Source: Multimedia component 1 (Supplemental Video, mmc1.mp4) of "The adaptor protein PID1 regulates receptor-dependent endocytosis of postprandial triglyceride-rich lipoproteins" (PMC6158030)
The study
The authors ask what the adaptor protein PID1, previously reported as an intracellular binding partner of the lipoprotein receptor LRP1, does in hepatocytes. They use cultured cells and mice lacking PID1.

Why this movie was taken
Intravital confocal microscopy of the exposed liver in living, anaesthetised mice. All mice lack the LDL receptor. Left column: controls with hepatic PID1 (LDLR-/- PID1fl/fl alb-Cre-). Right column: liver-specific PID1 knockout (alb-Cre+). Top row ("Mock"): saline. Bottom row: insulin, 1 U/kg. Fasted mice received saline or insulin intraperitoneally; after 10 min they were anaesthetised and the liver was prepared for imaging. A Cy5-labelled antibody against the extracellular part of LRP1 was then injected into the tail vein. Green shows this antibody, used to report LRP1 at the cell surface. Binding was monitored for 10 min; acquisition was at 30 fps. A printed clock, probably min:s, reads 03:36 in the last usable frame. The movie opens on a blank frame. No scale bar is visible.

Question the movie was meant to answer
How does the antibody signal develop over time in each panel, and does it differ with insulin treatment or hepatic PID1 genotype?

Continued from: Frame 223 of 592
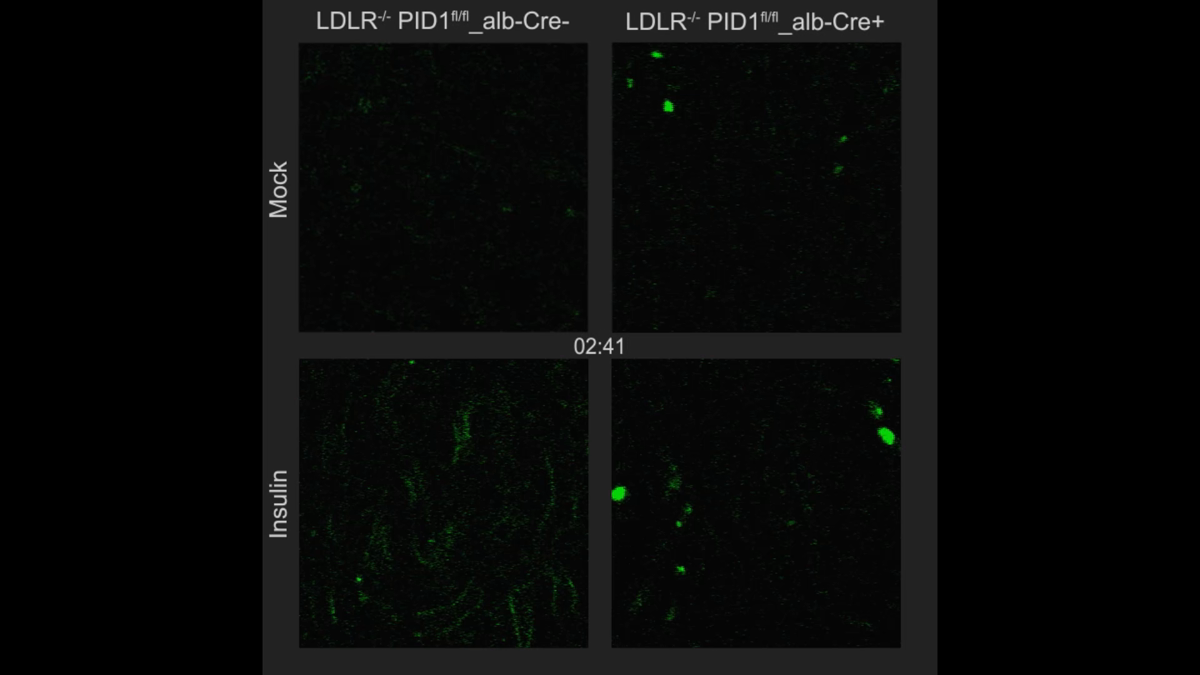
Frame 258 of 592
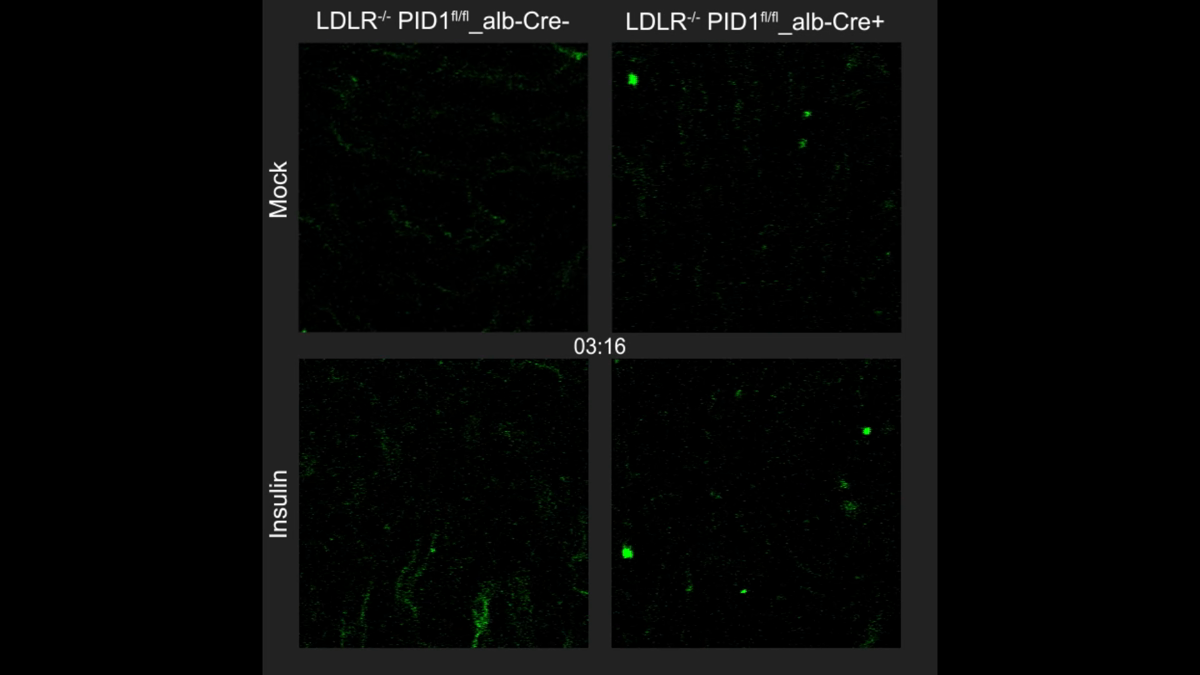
The insulin-treated control is steadily accumulating antibody along its sinusoids. Its brightest mid-field strand recurs with a nearby spot from 02:41 to 03:16, spacing kept, and whenever the same strand is back in view it is brighter: about one and a half times as bright near 03:15 as near 02:48, after the edited fade-in had ended. Gain in one fixed structure over tens of seconds fits progressive binding better than a bolus passing in plasma. The losses at 02:53, 02:59 and 03:06 are movement, because the strand returns within seconds.

Depth movement alone can cause such swings: in the insulin-treated knockout, one pair of bodies swells and brightens at 03:04, then shrinks and dims by 03:16 beside a steadier neighbour.

The two saline livers are also beginning to label. In the control, broken arcs keep the same layout each time they return from about 02:59, unlike the passing tracks before injection. In the knockout, a faint strand holds one position beside the large body throughout. All this signal is far below that in the insulin-treated control, and the insulin-treated knockout shows no strand as clear. The contrast still fits insulin exposing LRP1 through hepatic PID1, although antibody delivery may also differ between mice.

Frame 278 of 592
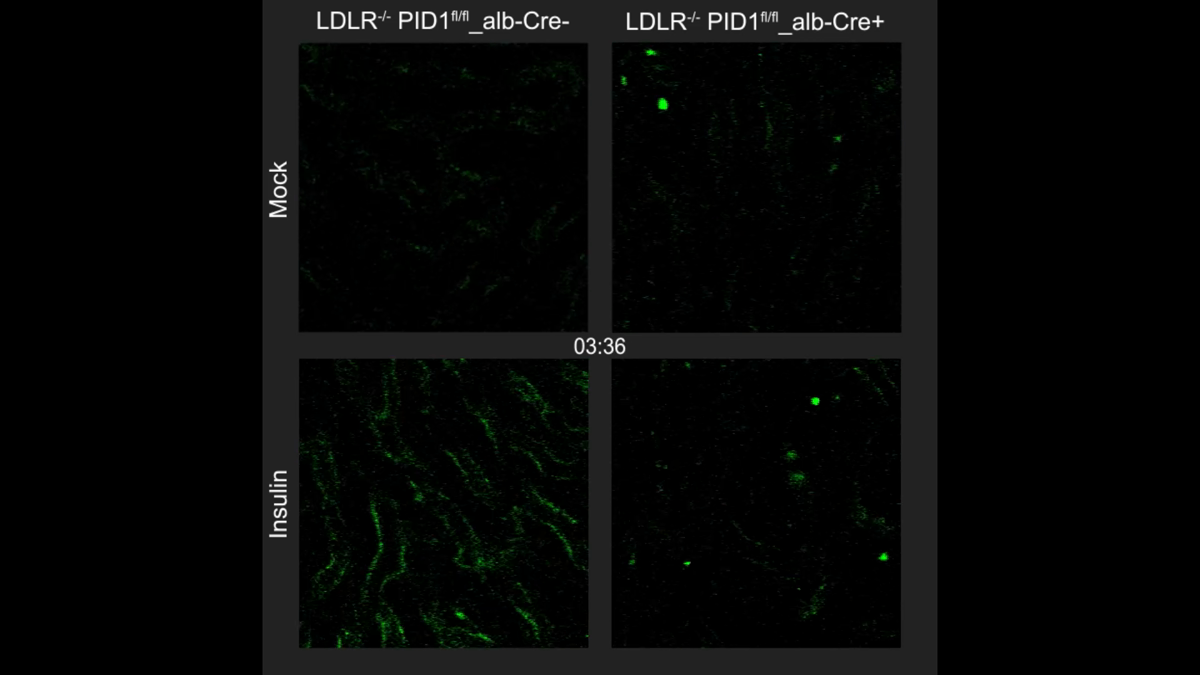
Hepatocytes in the insulin-treated control now most likely display antibody-bound LRP1 along their blood-facing sides, as a wide network of strands is sharp by 03:29 and recurs to 03:36. Two adjacent wavy strands keep their spacing from a hooked bright structure at 03:23, 03:29 and 03:33, and the hook itself keeps gaining, by roughly a third between about 03:15 and 03:32, so bound antibody is still rising. Movement hides this at moments: the network nearly leaves at 03:26 as the hook drops to the edge. Many strands run in pairs around dark interiors. If those are lumens, this favours wall labelling over antibody in plasma, though endothelial cells could contribute.

The saline control's faint broken network also strengthens slowly, and the saline knockout's strand beside its body is now clearer and joined by parallel neighbours. The insulin-treated knockout shows mainly moving background bodies, with one faint curved line returning beside them from 03:28. Label is therefore forming in more than one condition, but far more strongly in the insulin-treated control.

Insulin raising surface LRP1 through hepatic PID1 fits better than PID1 simply retaining it, but one field per mouse cannot exclude differences in antibody delivery or focal plane.

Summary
Hepatocytes face sinusoidal blood across fenestrated endothelium, so injected antibody can reach LRP1 exposed on their basolateral membrane. In other work, insulin moves LRP1 there from internal stores (PMC3368875); PID1, which binds LRP1's cytoplasmic tail (PMC2823744), might assist or oppose this.

From 00:00 to about 01:54, probably before antibody, no liver kept a sinusoidal pattern. Bright bodies left and returned with their spacing kept, as autofluorescent material in breathing tissue would. An injection title hid the next half minute, so antibody arrival was not seen.

By 02:28–02:41 the insulin-treated control showed recurring strands along probable sinusoid borders. One tracked strand roughly doubled between about 02:48 and 03:30 and was still brightening near 06:00. Faint strands recurred in both saline livers before 03:16. The notes stop at 03:36, but the recording runs past 08:00, and by about 06:00 all four livers show paired sinusoid walls. Movement and edited fades caused many of the brightness swings.

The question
Yes for this set of fields. Signal builds over minutes in every panel and then slows, but it becomes far stronger in the insulin-treated control. Around 07:00–07:30 (frames 480–510), panel brightness there is about six times the saline control's and about four times either knockout's. The two controls reach half of their own final level at nearly the same time, about 04:05–04:10, so later delivery to the saline control is an unlikely explanation; the difference is in the amount bound. In the knockouts, insulin adds nothing visible: the insulin-treated one ends at about 0.9 of its saline counterpart. This fits insulin raising surface LRP1 only when hepatic PID1 is present. The saline knockout ends somewhat above the saline control (about 1.2 to 1.5 times), as PID1 retaining LRP1 would predict, but far short of the insulin-treated control, and such a difference could be sampling. The knockouts also reach half level later, about 04:55 and 05:20. In the insulin-treated one this is partly because the field slid to better-labelled tissue near 05:25, so its near-blank view at 03:36 (frame 278) understates its label. One field per mouse, tissue depth, injected dose and unknown display scaling limit the size of these effects.

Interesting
1. In all four livers the strands become pairs around dark interiors, and those interiors stay dark while the walls brighten. This suggests labelled sinusoid walls and not antibody filling plasma (fairly sure), but hepatocyte and endothelial membranes cannot be separated. A plasma dextran, an endothelial marker, isotype-matched Cy5 antibody and hepatocyte LRP1 knockouts would test this.

2. The bright bodies precede probable injection; the saline control has fewest, while the insulin-treated control has nearly as many as the knockouts early on. The largest bodies are in the knockouts. They could be lipofuscin, pigment or Kupffer cells; sampling is the simplest explanation, and an effect of PID1 loss is only a guess (low confidence). Spectral imaging with F4/80 labelling, counted across many fields and mice, would tell.

3. Label in the insulin-treated control stays along the sinusoid walls to about 08:10, while the areas between sinusoids remain nearly dark. LRP1 may stay at the surface after insulin, or endocytosed antibody may lie just beneath the membrane, unresolved, or be too dim (low confidence). Motion-corrected imaging with a pH-sensitive dye or a surface-quenching step would distinguish these.

